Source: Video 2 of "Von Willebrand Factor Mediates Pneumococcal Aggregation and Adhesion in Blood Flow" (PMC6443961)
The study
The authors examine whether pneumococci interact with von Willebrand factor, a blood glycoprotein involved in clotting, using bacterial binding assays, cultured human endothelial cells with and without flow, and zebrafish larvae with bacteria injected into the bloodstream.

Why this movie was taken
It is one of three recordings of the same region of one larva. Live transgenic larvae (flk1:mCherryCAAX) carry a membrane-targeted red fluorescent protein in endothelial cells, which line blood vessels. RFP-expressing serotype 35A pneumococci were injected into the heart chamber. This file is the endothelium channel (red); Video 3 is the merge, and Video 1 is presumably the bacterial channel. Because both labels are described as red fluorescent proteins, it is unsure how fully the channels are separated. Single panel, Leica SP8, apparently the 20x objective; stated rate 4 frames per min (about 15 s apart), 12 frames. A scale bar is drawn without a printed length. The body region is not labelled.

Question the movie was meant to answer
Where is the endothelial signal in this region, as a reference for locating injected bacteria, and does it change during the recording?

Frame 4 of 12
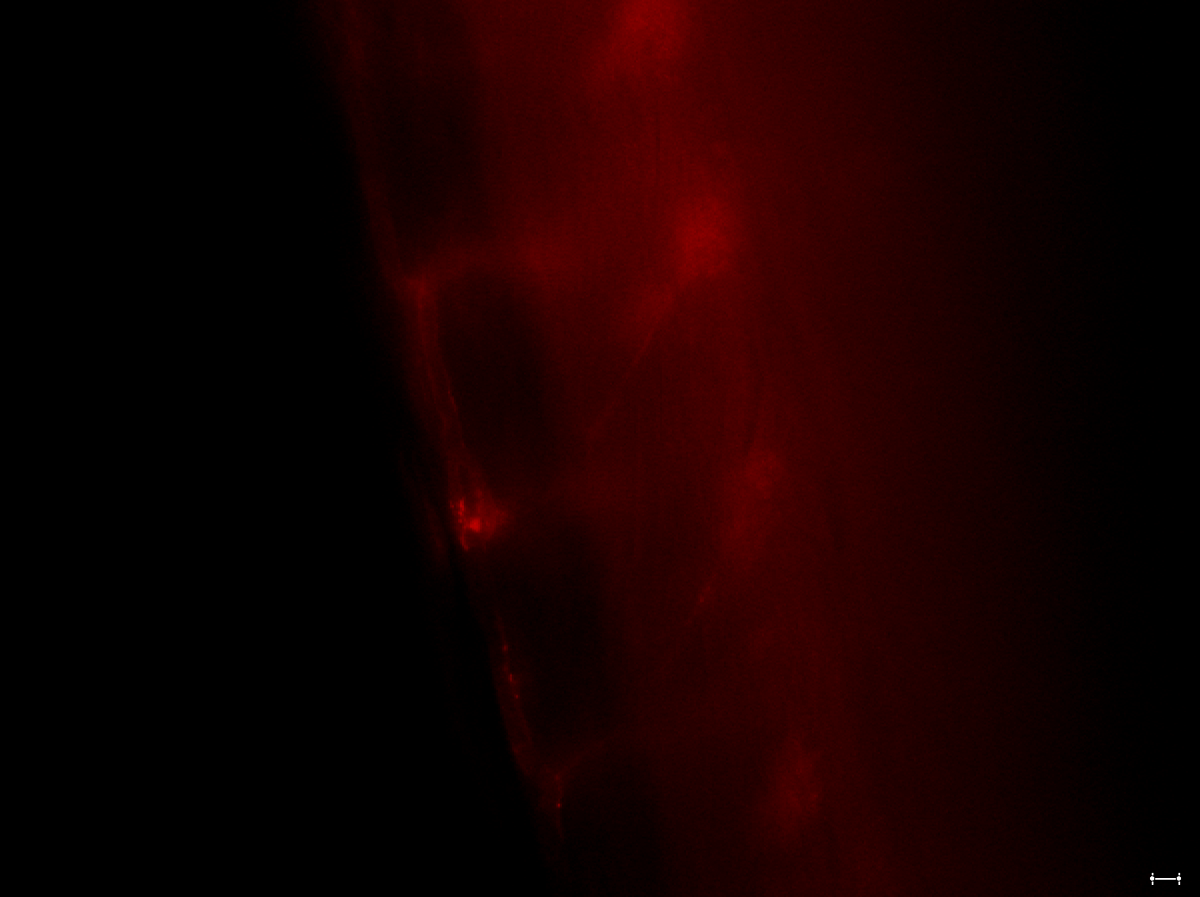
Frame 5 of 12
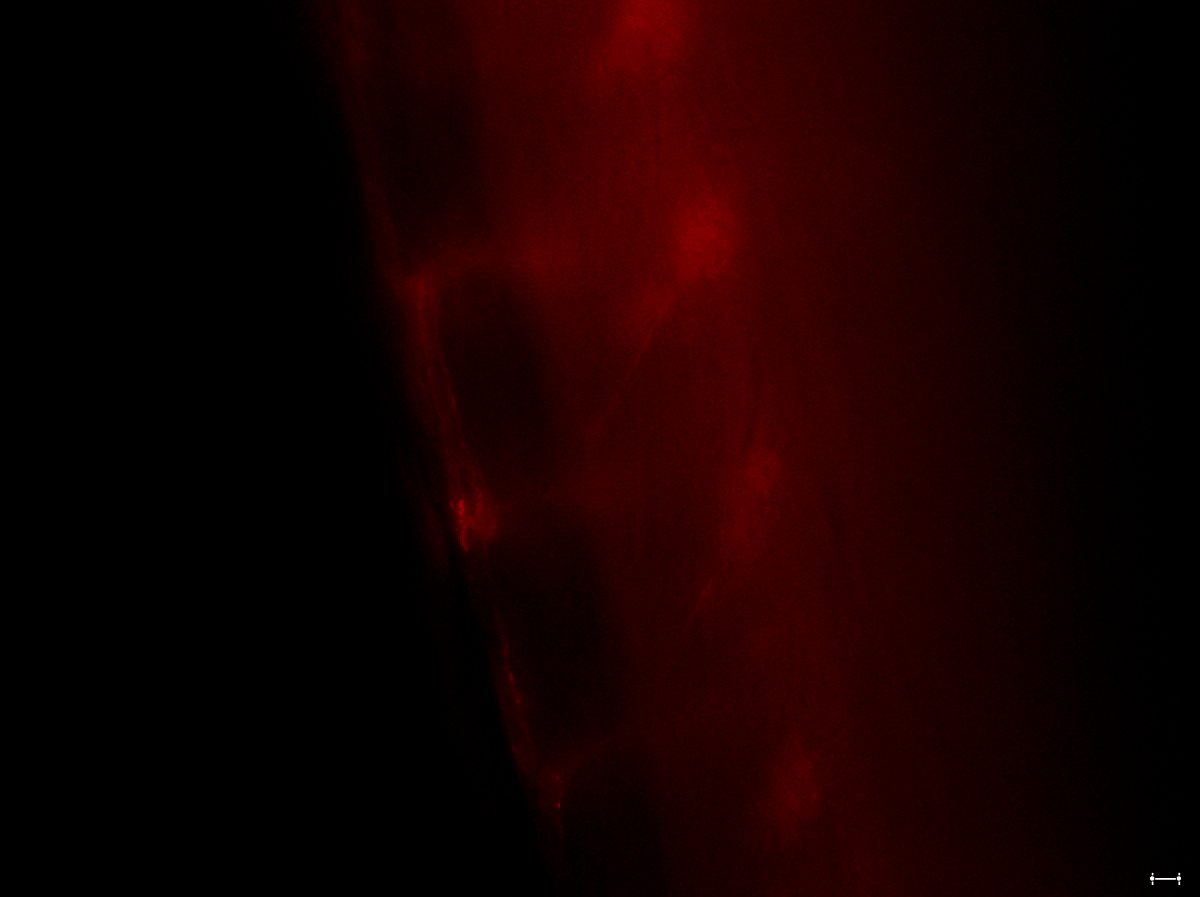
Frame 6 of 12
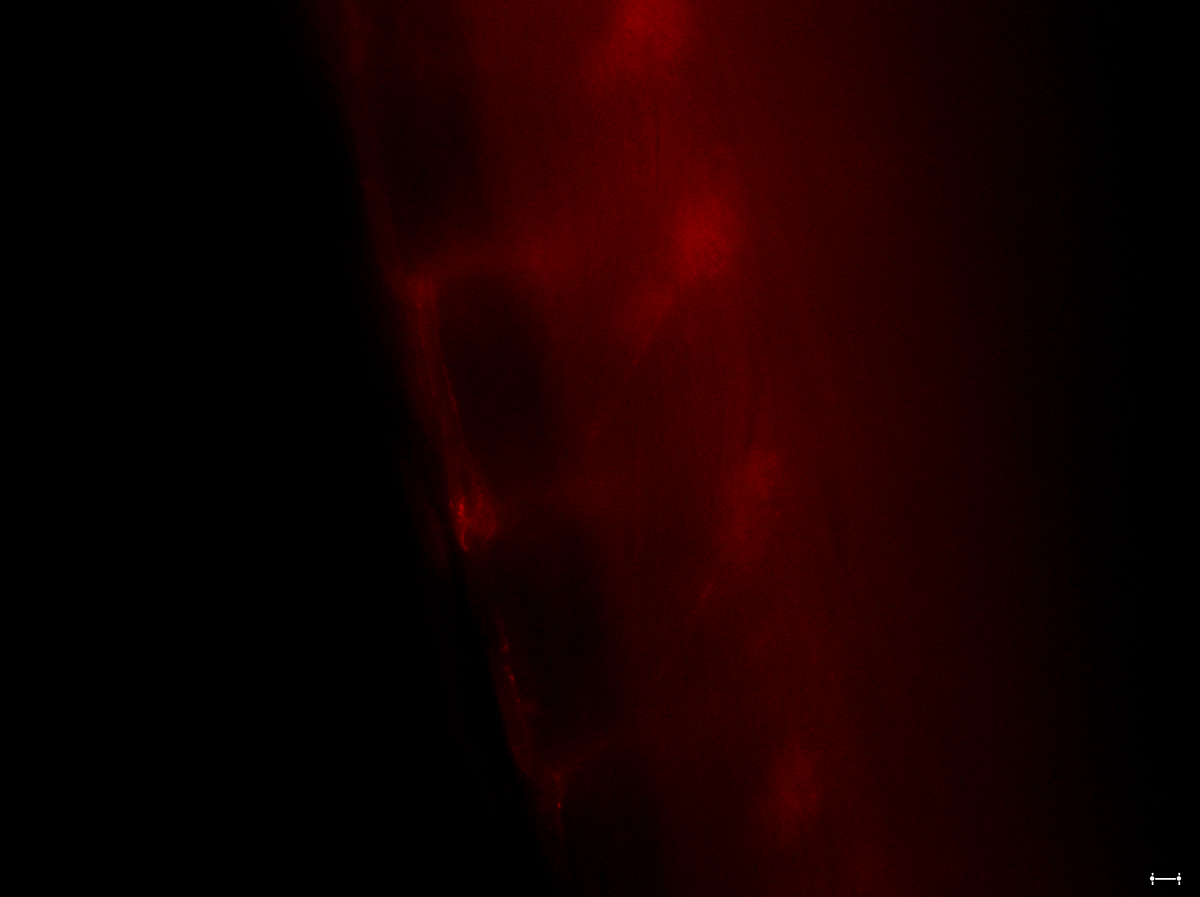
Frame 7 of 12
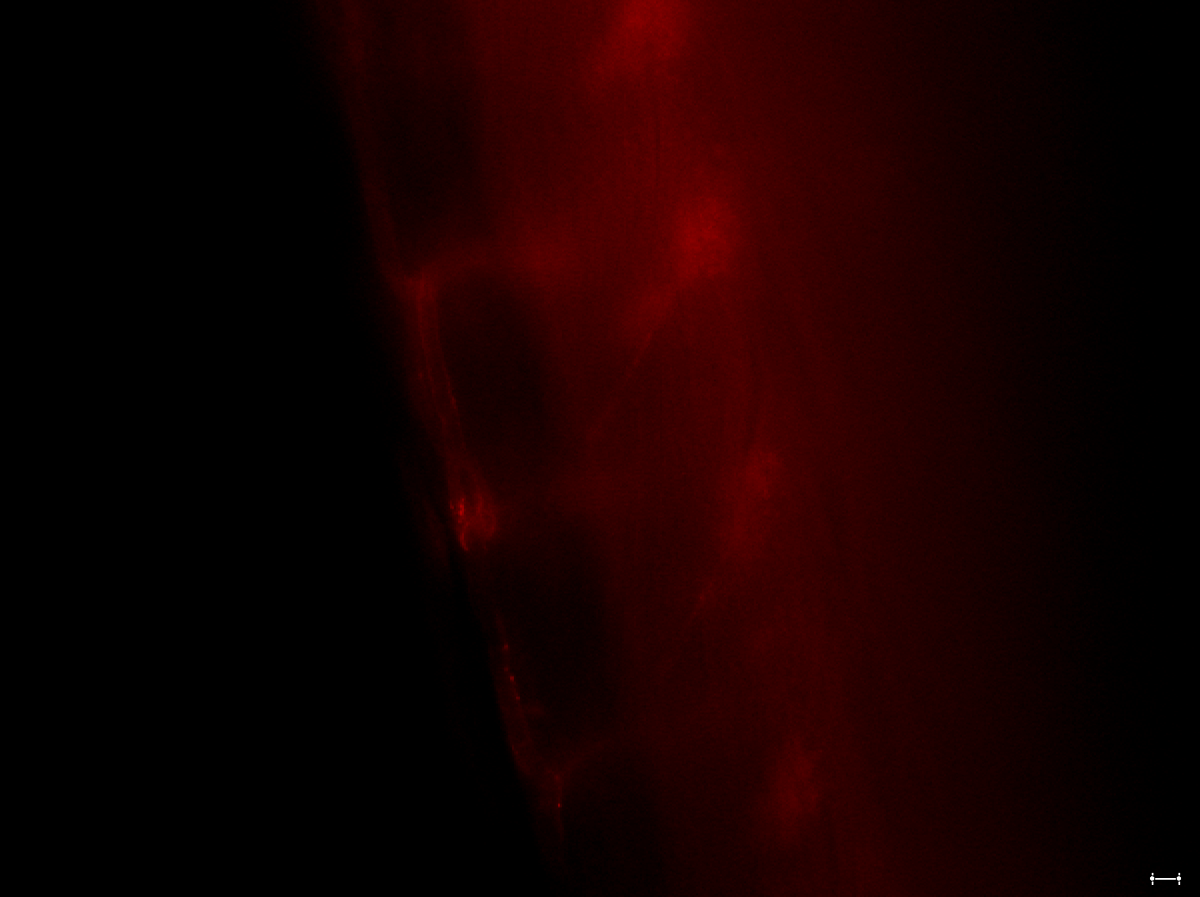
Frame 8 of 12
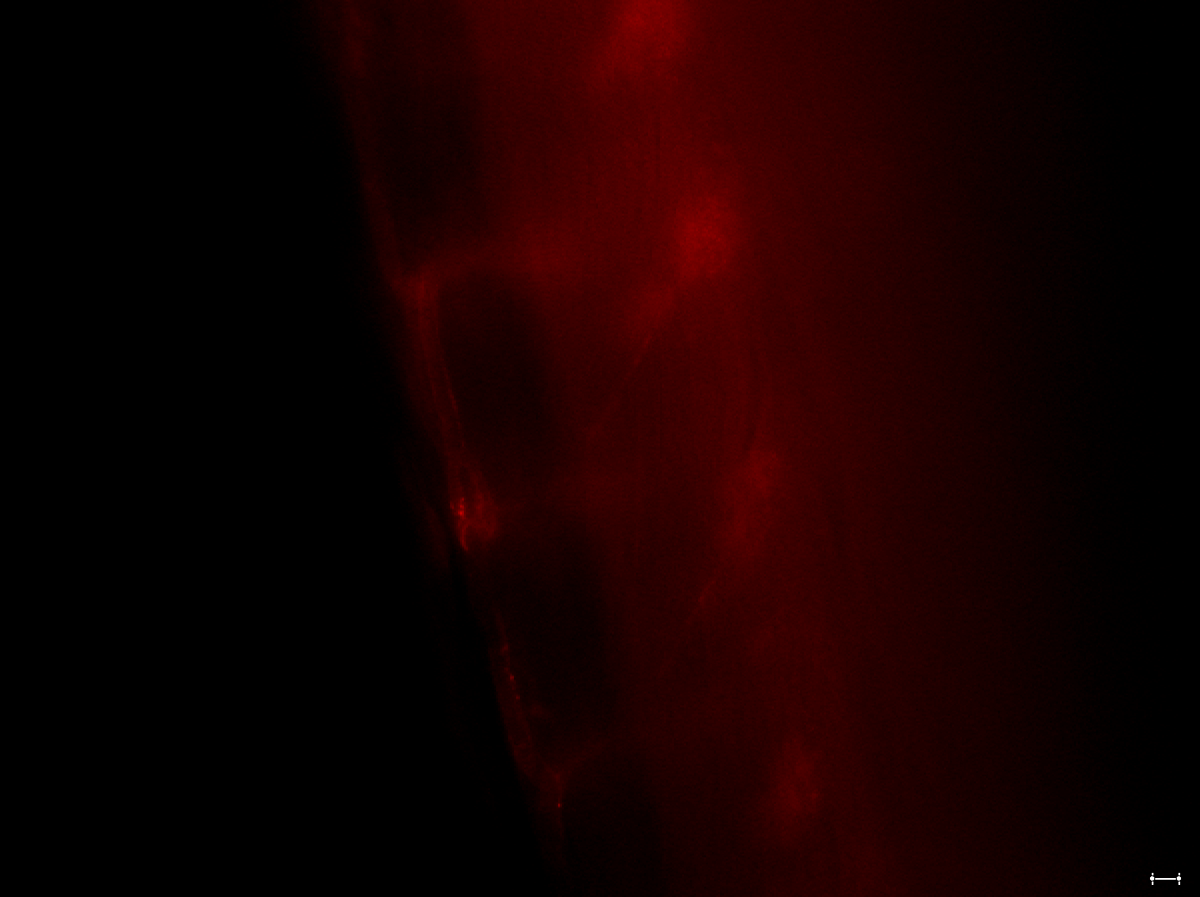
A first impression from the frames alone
A dim structure moves along the wall, then leaves it and slows. Seen: a dim patch beside the brightest lower-wall punctum narrows in frame 4, slides along the wall over frames 5 and 6, then draws away and almost stops about 8 µm from the wall, with its brightness kept. Its mean pace was near 10 µm per minute. Inference: the pace and persistence could suit a crawling leukocyte, possibly carrying RFP bacteria or mCherry debris, which would explain a signal outside the vessel. A fast-moving endothelial process or a cell gliding along it is also possible. Exit through the wall was not seen.

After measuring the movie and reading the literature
A faint cell leaves a vessel wall
In one zebrafish larva injected with pneumococci, one faint red body the size of a small cell slides about 7 µm along the edge of a blood vessel, then moves away and almost stops about 8 µm from the wall; an ordinary immune cell crawling beside the vessel is the likeliest explanation, but no cell marker was used.

What is missing comes first: there is no leukocyte marker, no separate bacterial channel, no z-stack and no uninfected larva. The case is one body in one larva over 2.75 minutes.

A small vessel runs near the body edge, with intersegmental branches joining it at muscle boundaries. Beside its muscle-side wall lies a faint red patch. It is present from frame 1, centred about 2.5 µm from the wall. It stays for four frames, slips about 7 µm along the wall between frames 4 and 5, turns away, and nearly stops about 8 µm from the wall in frames 10-12. It covers 38-55 µm², changes shape, and ends with about its starting signal after a dip in frame 5. Path speed is about 7 µm/min; red drift is nil.

The other two movies are the same recording. Video 1 is brightfield, and Video 3 is brightfield plus Video 2. The supplement confirms that bacteria and endothelium share the red channel, so colour cannot identify the patch.

Brightfield gives an independent check. Tissue darkens where and when the patch arrives: 0 of 1188 displaced tracks do as well, or 2 of 1188 if the four stationary frames are left out. The time resolution is weaker: one-frame shifts also score, and the true alignment is only best of 12. A moving physical body is well supported.

Its position relative to blood is less certain than I first wrote. Before arrival, the start and path are still while the lumen flickers frame to frame, and disturbance reaches successive sites as the patch does. The final site lies clear of the wall and is nearly as still as nearby tissue. But near-wall sites keep fluctuating after the patch has passed, overlapping lumen values. A position at the lumen edge or in a side pocket for part of the path is not excluded.

A motile cell is about 85% likely, and a leukocyte beside the vessel about 68% (inference from speed, size and shape change). The first reader's observation stands with corrections; the inference is partly supported. Crossing of the wall was not seen, and cargo is untested.

The source paper does not report it in the passages searched, Fig 4 or Fig S3; Figs S1, S2 and S4-S6 do not show larvae. The nearest paper read, PMC7604347, already shows neutrophils and macrophages crawling on outer vessel surfaces in larval zebrafish, uninjured fish included. What remains new is one unidentified example in an infected larva. Its use is a caution: dim moving red signal here need not be bacteria or endothelium.

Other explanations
1. Cell or clump in a vessel space: at the lumen edge, in a side pocket, or in a stalled or lymphatic vessel (about 15%). For: near-wall path sites fluctuate after it passes. Against: those sites were still before arrival, and the final site (547,718) lies well clear of the red wall, with r 0.76-0.93 against 0.88-0.96 in nearby tissue at (560,730) and flicker 0.48-0.56 against about 2 in lumen and 0.33 in muscle.
2. Endothelial process or detached endothelial fragment (about 8%). For: would be red. Against: separates fully, vacates its start, diffuse rather than membrane-sharp.
3. Two unrelated signals, one fading and one appearing (about 4%). For: the frame 4-5 gap. Against: frames 5-12 are continuous and the start brightens in brightfield as the patch leaves.
4. Pigment or granule-bearing cell (about 3%). For: pigmented band nearby. Against: too fast (established knowledge).
5. Fixed membrane through focus, drift or display artefact (about 2%). Against: drift 0-0.05 px; local brightfield change follows the patch.

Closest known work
Nearest, PMC7604347 (passages read): in zebrafish larvae neutrophils and macrophages crawl on the abluminal surface of trunk vessels, including the DLAV and intersegmental vessels, with injury and in uninjured fish. Same: crawling beside a trunk vessel wall. Differs: injury rather than bacteraemia, cell reporters, longer recordings. Left as new: only that one unlabelled-type cell behaves this way in a pneumococcus-injected larva.
PMC4992281 (passages read): pneumococci in kdrl:mCherry zebrafish; bacteria found outside vessels after bloodstream injection; phagocytes recruited in the brain. Perivascular crawling not in the passages read.
PMC9858863 (passages read): states that intravenous pneumococci are cleared by phagocytosing leukocytes in zebrafish larvae; expression and genetics.
PMC7917198 (passages read): leukocyte tracking after wounding; no usable speed in the passages returned.
PMC12916771 and PMC11661168 (not opened; titles and abstract openings only): perivascular macrophages and vessel responses in larvae.

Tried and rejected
Separate bacterial channel: none exists. Exit through the wall: not seen; the centroid is already on the tissue side in frame 1. My earlier claim that the whole path lies outside perfused lumen: narrowed to the frames before arrival and the final site, because near-wall sites fluctuate later. Free permutation of time points (0 of 20,000): dropped as evidence, since frames are autocorrelated; replaced by 1188 displaced tracks. Late-minus-early brightfield change alone: confounded by blood flow. Brightfield at the final site: uninformative in the dark band. Link to bright transient objects in frames 2, 3 and 4: single events, no claim. Literature on red leukocytes in flk1/kdrl lines: nothing specific found.

